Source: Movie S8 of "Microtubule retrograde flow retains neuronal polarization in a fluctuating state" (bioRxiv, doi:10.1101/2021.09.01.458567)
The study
The authors film cultured hippocampal neurons from embryonic mice (E16.5 to E17.5) to ask how the microtubules in neurites behave before and after one neurite becomes the axon. They use labelled tubulin, photoconversion and drugs.

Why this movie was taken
It follows tubulin in one untreated neuron from before to after axon formation. Imaging began after one day in culture. The neuron expresses the tubulin TUBB2a fused to mScarlet; mNeonGreen-CAMSAP3 was co-expressed in this experiment but is not shown. After a title card there is one panel, "Tubulin", colour-coded by intensity: dark purple low, yellow high (bar marked 0.1 and 0.9). A clock gives hours:minutes, reaching 22:03 h. The methods give one image per minute; the interval between movie frames is not stated. The scale bar is unlabelled, probably 20 µm as in the matching figure. The authors' white arrow points to the neurite they identify as becoming the axon. Frames were aligned for drift, which can leave blank edge strips.

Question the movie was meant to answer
How does tubulin intensity in each neurite behave over time, before and after axon formation?

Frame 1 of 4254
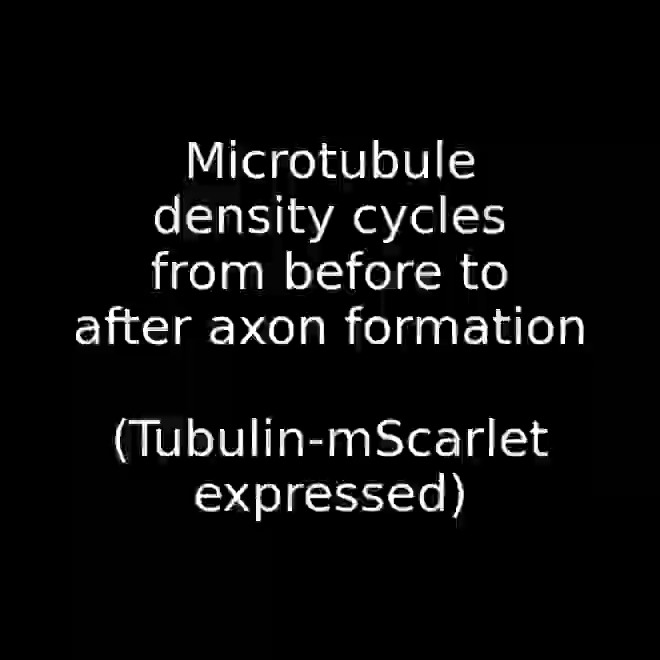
A hippocampal neuron after a day in culture typically carries several short, similar neurites around its cell body, and over the next day or so one of them outgrows the rest to become the axon. Each neurite is held up by microtubules, polymers of α- and β-tubulin that bear load and serve as tracks for kinesin and dynein. Neurites can gain microtubules by local polymerisation and nucleation or by transport from the soma, and lose them by depolymerisation or by retrograde sliding. In other work, stabilising microtubules in one neurite was enough to make it an axon, so how the unpolarised cell distributes them matters.

This neuron expresses TUBB2a-mScarlet, which joins the tubulin pool. Its signal reports polymer plus free subunits, and also varies with neurite thickness, so brightness is only an indirect measure of microtubule density. Filming across polarisation tests whether each neurite holds a steady tubulin content or gains and loses it, and whether the future axon behaves differently.

The neuron's state cannot be judged yet, because only the title card is showing. Its phrase "density cycles" is the authors' conclusion, to be checked against repeated rises and falls within individual neurites.

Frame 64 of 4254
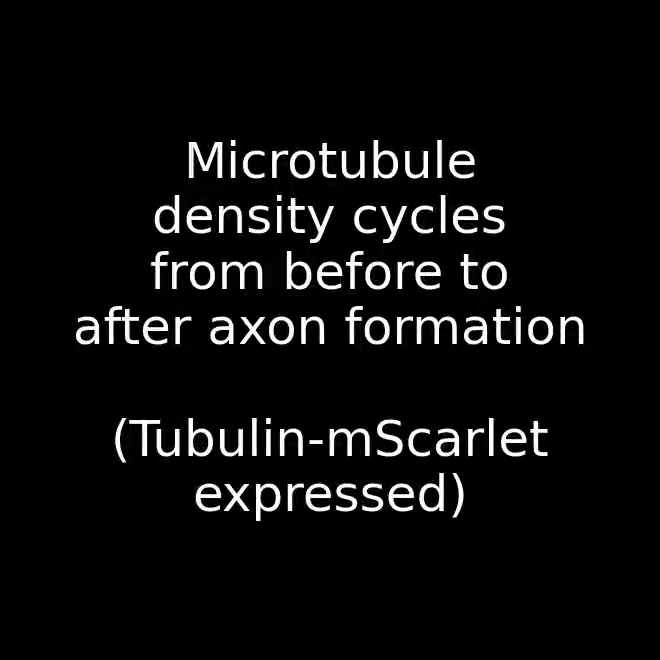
The neuron has not yet come into view: the title card stays up through this whole interval, so nothing can be said about its neurites or their tubulin, and no experimental time has passed on a clock. The absence of change here carries no biological information, and the neuron's starting state, including how many neurites it has and how TUBB2a-mScarlet is shared among them, remains open.

When the cell appears, the useful comparison will be between neurites at the same moment. If one neurite gains tubulin while others lose or hold theirs, local redistribution or local assembly would be likely; if all rise or fall together, a change in expression, bleaching or focus would be the simpler explanation.

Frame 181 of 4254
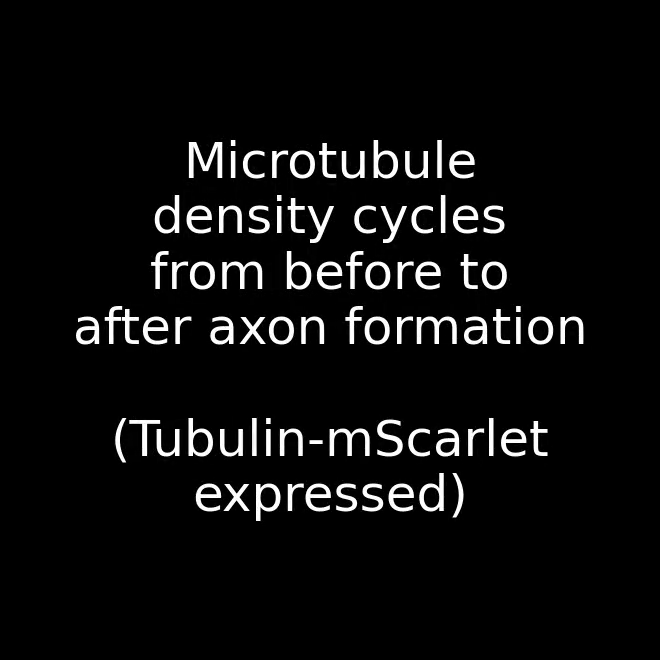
The neuron is still hidden behind the title card, so this interval adds nothing about its neurites or their tubulin, and neither the steady-content nor the gain-and-loss picture is supported or weakened.

When the cell appears, the timescale of any change will help separate mechanisms. In other work, individual microtubule ends grow and shrink within seconds to minutes, and actin waves that raise microtubule polymerisation travel along neurites at 2–3 µm per minute (PMC4805541), so one wave could fill a neurite in ten minutes or so. Bulk sliding of the microtubule network is much slower, around 0.1 µm per minute (PMC9635826), and would need hours. A rise in TUBB2a-mScarlet along a neurite's length would therefore point to a change in its overall microtubule content, provided the neurite does not simply thicken, while brief local flickers would be weak evidence of that.

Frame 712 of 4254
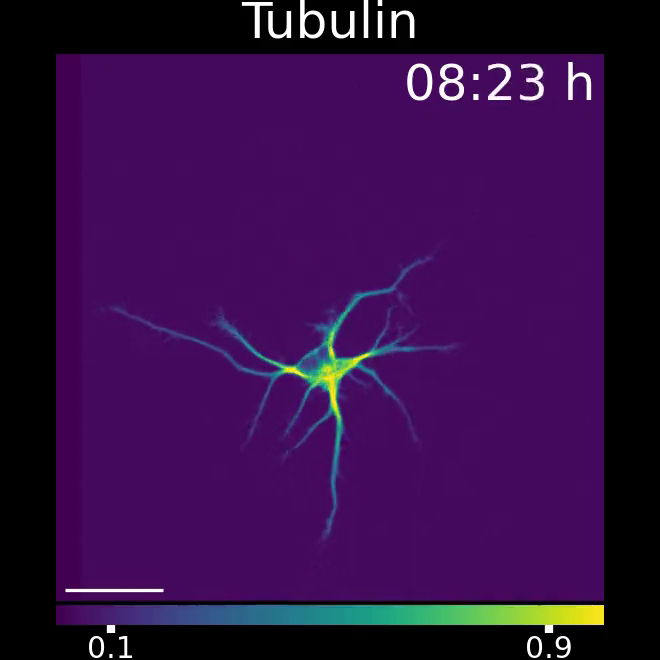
The neuron is still unpolarised, with five main neurites and several thinner branches, and its tubulin shifts among them instead of staying evenly shared. The upper neurite carries strong TUBB2a-mScarlet near its base at 01:03 h, fades by 03:59, fills along its whole shaft between 06:17 and 06:39, and is dim again by about 07:30, with its tip pulled back. Meanwhile a shorter neurite peaks near 02:31, and the opposite long neurite brightens and starts lengthening from about 01:30 and stays well filled from about 04:15 to 06:00. The lower neurite first makes a failed advance, gaining at least 11 µm (if the bar is 20 µm) by 06:17, thinning and pulling back by 06:39, then refilling and regrowing by 07:31. A new neurite sprouts beside the opposite neurite's base.

Neurites peaking at different times argues against bleaching, focus or expression as the sole cause, although rising expression probably explains the gradual brightening around the soma. The upper neurite's front runs outward at roughly 2–3 µm per minute and the fill is gone in little over an hour, so microtubules are probably assembled and lost, or moved in and out, neurite by neurite. Intensity alone cannot separate these, or exclude thickening. No regular period is established.

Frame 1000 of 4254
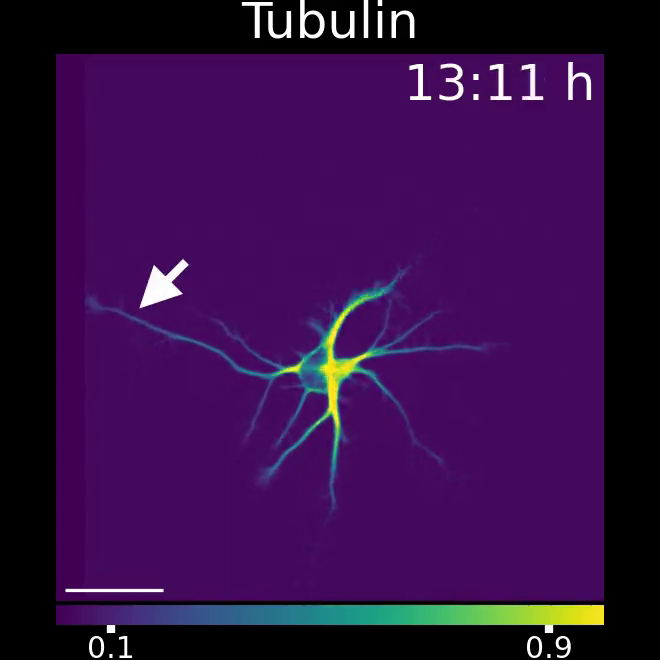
The neuron keeps redistributing tubulin among its neurites, now with clear repeats within single ones. A short neurite on the arrowed neurite's side is rich in TUBB2a-mScarlet at 08:23 h, dims by 09:11 and refills by 09:59. The arrowed neurite, which shares its base, fills along its shaft at 11:35–11:50 and dims by 12:23. The neurite on the far side of the soma then peaks and largely empties within 48 minutes, while the upper neurite pulses near 08:40, 09:35 and 11:50 and fills and thickens again by 13:11.

This supports repeated gain and loss, still without a regular period. Sister neurites filling at different times suggests control of entry, retention or assembly in each neurite; transport and polymer turnover both remain possible.

The arrow marks the authors' presumptive axon. Its tip is already at the aligned image's edge by about 10:50, before the dense fill, so that advance did not need a full shaft, and at 13:11 it holds less tubulin than some rivals. Lasting enrichment has not yet distinguished it, and further growth may be hidden.

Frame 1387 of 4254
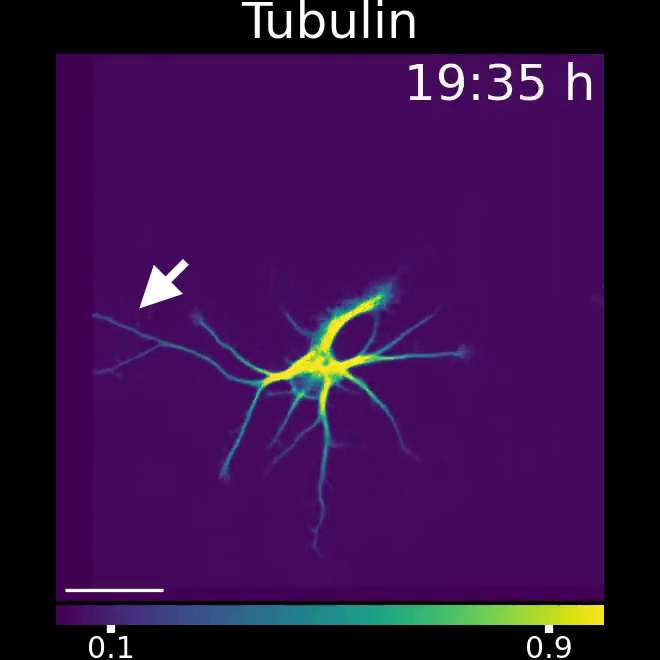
The neuron keeps emptying and refilling individual neurites, including its presumptive axon. After a brief fringed surge near 13:55 h, the arrowed neurite is dim at 14:15, fills along its shaft near 15:50, partly empties by 16:40, and refills more strongly to a long peak around 17:30–18:00. It then dims from its far end back toward the soma by 19:35. Since it also filled at 11:35, it too is cycling and has not locked in a high tubulin content. It comes out of this fill with a side branch, which has extended by 18:31, so a passing surge might supply microtubules for growth that outlasts it.

Its rivals remain active: a lower neurite fills near 14:11 and again near 15:00, extending with each fill and pulling back within about half an hour, the upper neurite pulses more often than the axon does, and by 19:35 a sister sharing the arrowed neurite's base has filled and lengthened. The refilled upper neurite is thick with a fringed front, resembling the actin-rich waves that widen neurites and admit microtubules in other work (PMC4805541). Such a wave is a guess here, and widening itself would raise the signal.

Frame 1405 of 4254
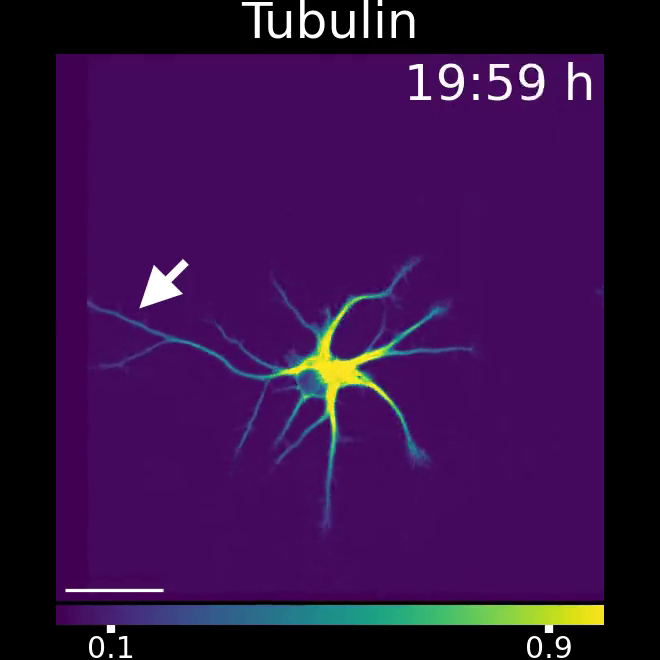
The neuron empties one neurite while filling another within minutes. The thick, fringed front in the upper neurite runs into its thin end, giving it a tubulin-rich tip by 19:43 h; from 19:51 the distal part dims while the base stays rich. The lower neurite on the side away from the presumptive axon gains TUBB2a-mScarlet outward from the soma, is filled nearly to its end at 19:51, and by 19:59 has a thinner, dimmer shaft behind an enlarged growth cone.

Outward spread at roughly 1–2 µm per minute, if the bar is 20 µm, resembles an actin wave (2–3 µm per minute in other work, PMC4805541) rather than fast motor transport. The wave probably widens the shaft and admits microtubules, but thickness may inflate the signal.

Sister neurites still diverge: of the two sharing a base opposite the axon, one fills as the other fades, while the arrowed neurite's sisters fade and it brightens slightly. A neurite can fill in ten minutes or so and begin emptying soon after, so widely spaced views probably missed some cycles.

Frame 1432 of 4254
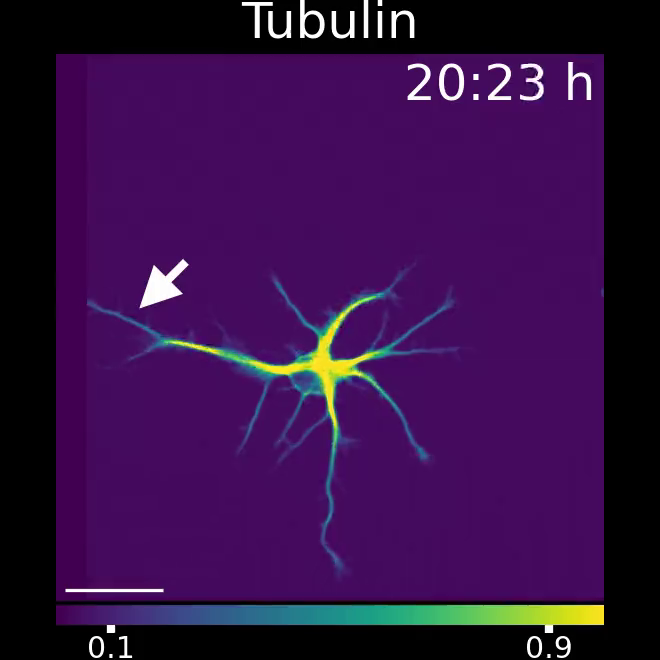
The neuron now sends a strong surge of tubulin into its presumptive axon, while other neurites fill and empty around it. The arrowed neurite changes only modestly until 20:15 h, when a fringed sheet spreads at its base; by 20:23 TUBB2a-mScarlet fills the shaft to its branch point, about 20 µm in 6–8 minutes if the bar is 20 µm. The front thus covers about 3 µm per minute, near the top of the range reported for actin waves (PMC4805541). The shaft is also thicker and fringed, as such a wave might make it, so widening probably explains part of the gain.

The surge has not yet enriched the axon beyond the branch point, and its side branch has dimmed and shortened. The upper sister neurite is reduced to a faint strand beyond the widened shaft, so its base has probably merged with it.

Below the soma, the longest neurite's dense fill builds from about 20:00 and peaks near 20:11; it then lengthens by roughly 9 µm as its proximal shaft dims, consistent with delivered tubulin supporting growth. Its neighbour away from the axon empties and its growth cone shrinks.

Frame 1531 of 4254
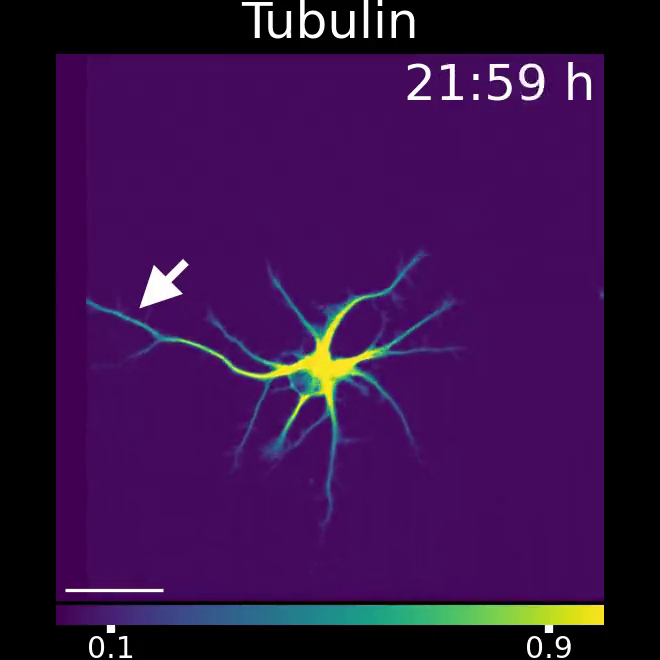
The neuron passes tubulin surges from neurite to neurite, beginning with its presumptive axon, where the surge crosses the branch point and runs to the image edge by 20:27 h. The upper neurite fills by 20:39, the short neurite beside it and the arrowed neurite's lower sister by 20:43, the neurite away from the axon between 21:11 and 21:31, and the longest lower neurite's base near 21:40. Most dim within about 15–40 minutes, consistent with neurites drawing in turn on a shared somatic supply, though several fills overlap.

The presumptive axon empties over the half hour after 20:27, then refills to its branch point by 21:59, so it is still cycling. Its shaft is now thinner and less fringed than in the last surge, so thickening alone is unlikely to explain the signal. The side branch regrew after the earlier surge and is fading again as this one arrives.

The longest lower neurite loses roughly the 9 µm it gained, retracting before its base refills, so a pulse does not secure growth. The axon's upper sister is distinct again soon after the surge, which fits a temporary merger with the widened shaft.

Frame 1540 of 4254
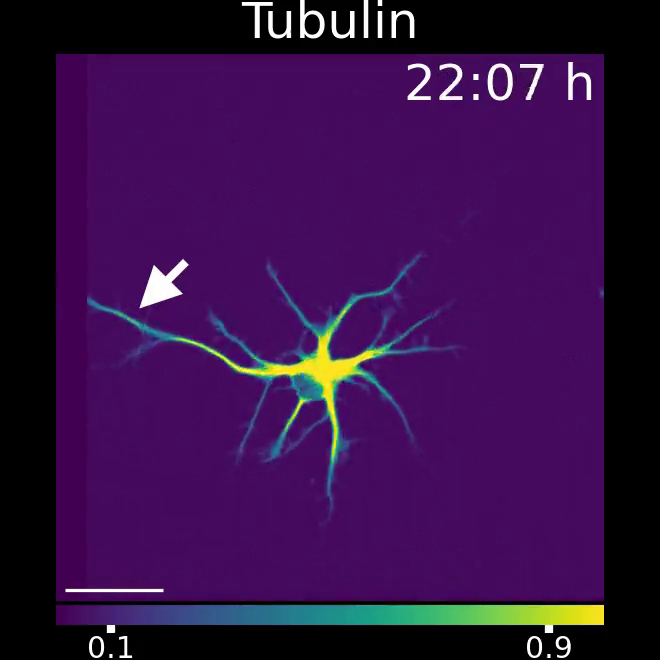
The neuron shifts its tubulin supply again, filling its longest lower neurite while the upper one loses signal. In the lower neurite, TUBB2a-mScarlet that was strong only at the base at 21:59 h now reaches roughly 10 µm further out, if the bar is 20 µm, averaging a little over 1 µm per minute. A fringed swelling sits near the front of this fill, so an actin-rich wave probably travels with it, although thickening may add to the signal. The tip has not advanced, so any growth has yet to follow.

The presumptive axon keeps its proximal fill, and its shaft is slightly brighter and wider just past the branch point, where new fringes have appeared. The surge or an accompanying wave is probably passing the branch, as the 20:23 surge did minutes after reaching it. Its side branch is fainter, as it was during that earlier surge. Away from the axon, one neurite dims distally and its growth cone shrinks, so the neurites still rise and fall separately.

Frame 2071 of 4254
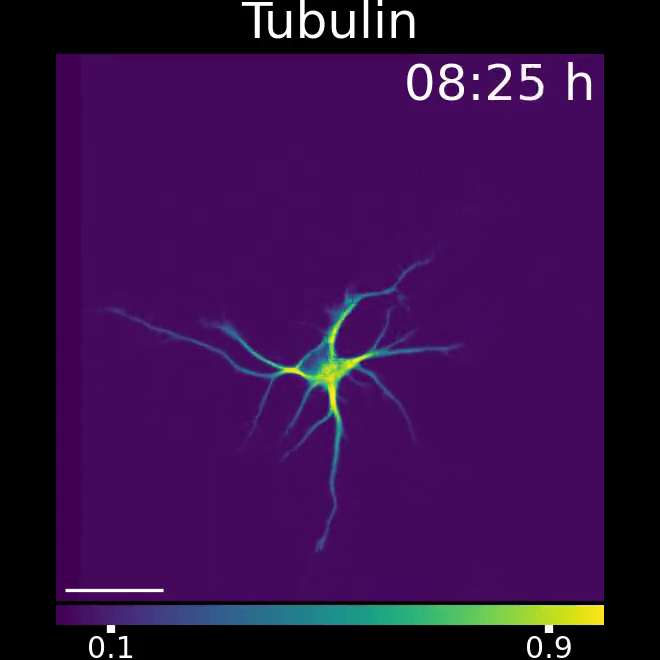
The neuron has not abruptly lost tubulin or withdrawn neurites. The clock restarts and the same early sequence recurs, so this is a replay of the unpolarised stage, and its rises and falls must not be counted as further cycles.

The second view clarifies how the presumptive axon competes locally. From 01:05 to 05:29 h it lengthens by roughly 12 µm, if the bar is 20 µm, as TUBB2a-mScarlet rises modestly along its shaft and strongly at its base. A fringed protrusion emerges from that base by 05:29 and becomes a long sister neurite by 08:25, carrying more tubulin than the dimmed axon shaft. The sister probably captured microtubules gathered at the shared base, although local assembly is possible.

Elsewhere, the lower neurite's base fills by 05:29 and its tip runs out by 06:17, but it thins and pulls back within about 20 minutes before a second fill carries it out again by 08:25. The upper neurite fills, then dims and retracts. Filling may therefore permit growth without guaranteeing it.

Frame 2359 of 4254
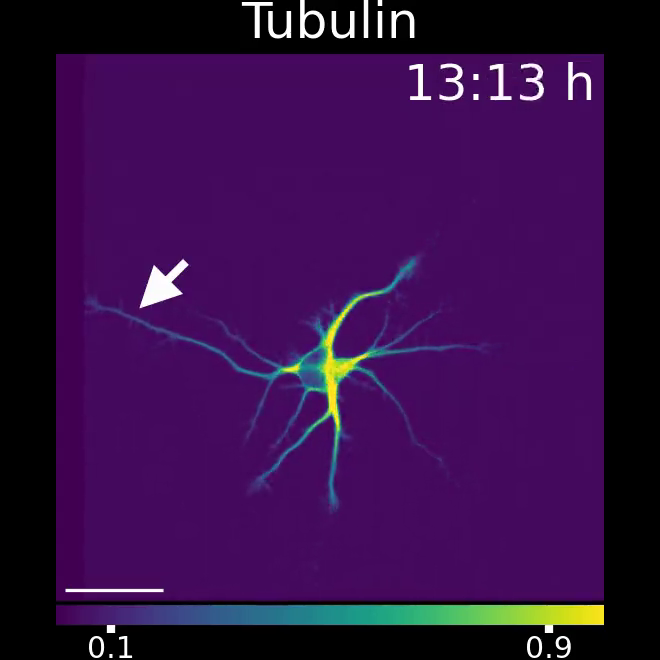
The neuron is still in replay, so these fills are already counted, but this second look shows how neurites sharing a base trade tubulin. The short sister beside the presumptive axon is rich in TUBB2a-mScarlet at 10:01 h. It has begun to fade by 10:49, then is thin and dim at 11:37, just as the axon fills along its shaft. By 12:25 both are low and their shared base has weakened too, so the base probably acts as a limited local supply that is fed in bursts.

The lower pair differs: both refill from their shared base between about 12:50 and 13:13, so a common supply does not force them to alternate. One lengthens by roughly 5 µm, if the bar is 20 µm, behind a broad growth cone. The longer one gains a tubulin-rich swelling about 9 µm short of its former tip, with a faint shaft still running beyond. The swelling was absent minutes earlier, so it is probably a wave moving outward through a thinned distal part rather than a new, retracted tip.

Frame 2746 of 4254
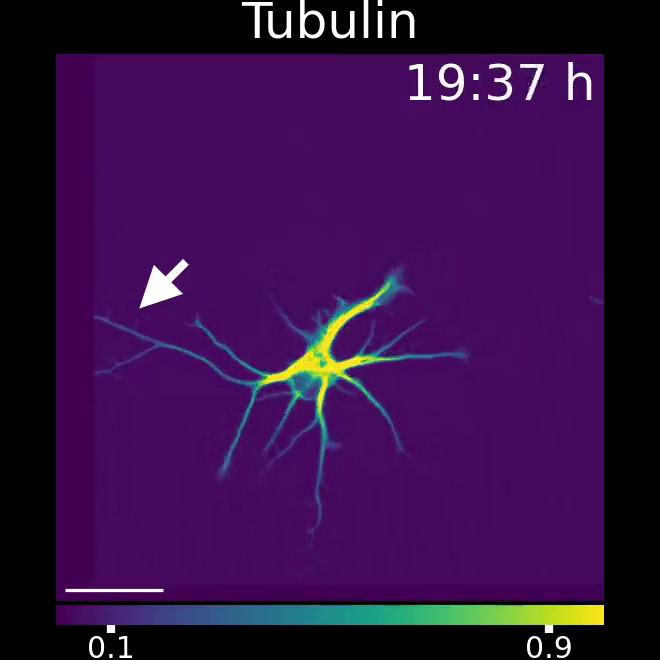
The neuron is still in replay, so its axon fill and emptying are already counted, but this view shows it starting a new neurite. Broad, fringed protrusions appear on the soma beside the upper neurite at 14:17 h; one gains TUBB2a-mScarlet by 16:25, extends as a filled process near 16:55 and is thin and dim by 17:29, then fills again near 18:05 and 19:15. Actin protrusion probably comes first and microtubules then enter, although actin is not labelled, and the young neurite starts cycling at once.

The presumptive axon fills twice, near 15:50 and, more strongly, near 17:40, partly emptying in between. Hourly views make this look like one steady rise. At half height these fills last roughly 40 and 90 minutes, against 10–25 minutes for most fills in the upper neurite, so the axon's pulses here are fewer and longer.

The longer lower neurite fills to its tip by 13:31, at about 2 µm per minute if the bar is 20 µm, and its 14:17 swelling belongs to a second, weaker fill, so tubulin reaches it in repeated outward waves.

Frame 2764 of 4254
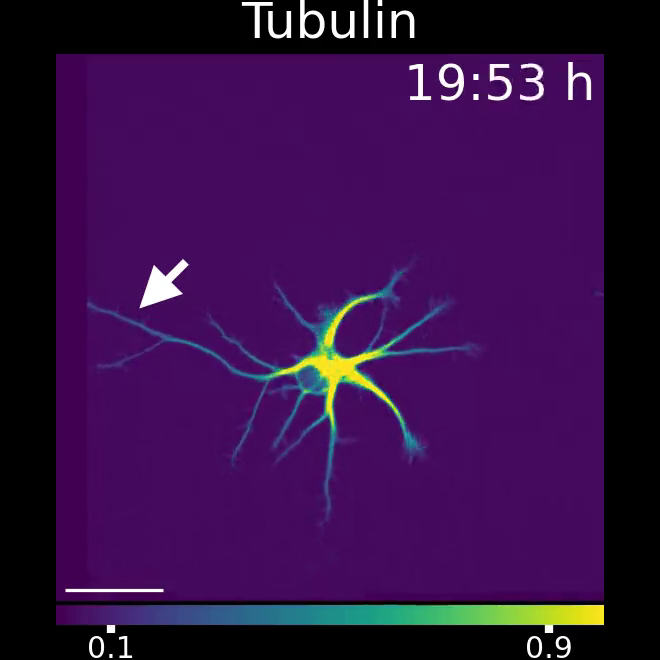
The neuron is still in replay, so this emptying of the upper neurite and filling of the one below it, away from the presumptive axon, are already counted. What this look adds is the order of events. The lower neurite is thin and dim at 19:37 h; by 19:45 its proximal half is rich in TUBB2a-mScarlet and its growth cone has begun to spread, before the strong fill arrives. By 19:53 the fill has almost reached a broad, fringed growth cone, most of it in the last few minutes at roughly 2 µm per minute if the bar is 20 µm, without clear lengthening. Actin remodelling or fainter early material probably runs ahead of the dense microtubules.

The soma's tubulin-rich region also thickens toward this neurite as the axon-side base narrows, suggesting that the central supply itself is redirected, although changes in cell thickness could contribute. The axon's lower sister loses its small growth cone meanwhile.

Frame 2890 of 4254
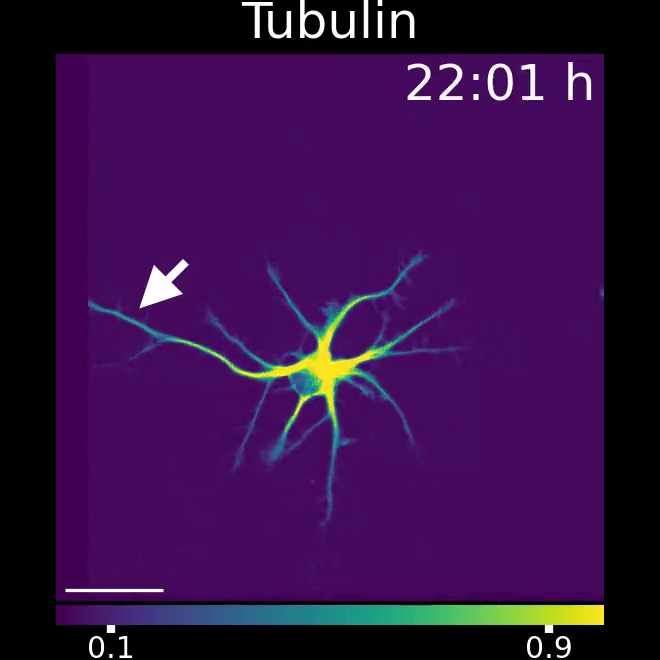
The neuron is still in replay, so most of these surges are already counted, but this look shows broad sheets spreading from the soma next to neurites that carry tubulin. At 20:17 h one spreads over the presumptive axon's base, and its upper sister shows only as a faint strand emerging beyond it; by 20:57 the sheet is gone and the sister is clear and well filled, with a growth cone. This favours temporary merger over retraction and regrowth.

A second sheet fills the angle above the lower neurite on the opposite side at 21:21, between fills of that neurite near 21:15 and 21:30. It has gone by 21:37 and the neurite thins by 22:01, so the sheet secures no lasting gain. The sheets are probably actin-driven, as somatic actin waves are in other work (PMC13538037), with weak TUBB2a-mScarlet inside that may be mostly free tubulin.

A short neurite beneath the soma, moderately filled at 21:37, has filled behind a fringed cone by 22:01 after the longest lower neurite's pulse has ebbed. The axon refills at the same time, so cycling includes minor neurites and their fills can overlap.

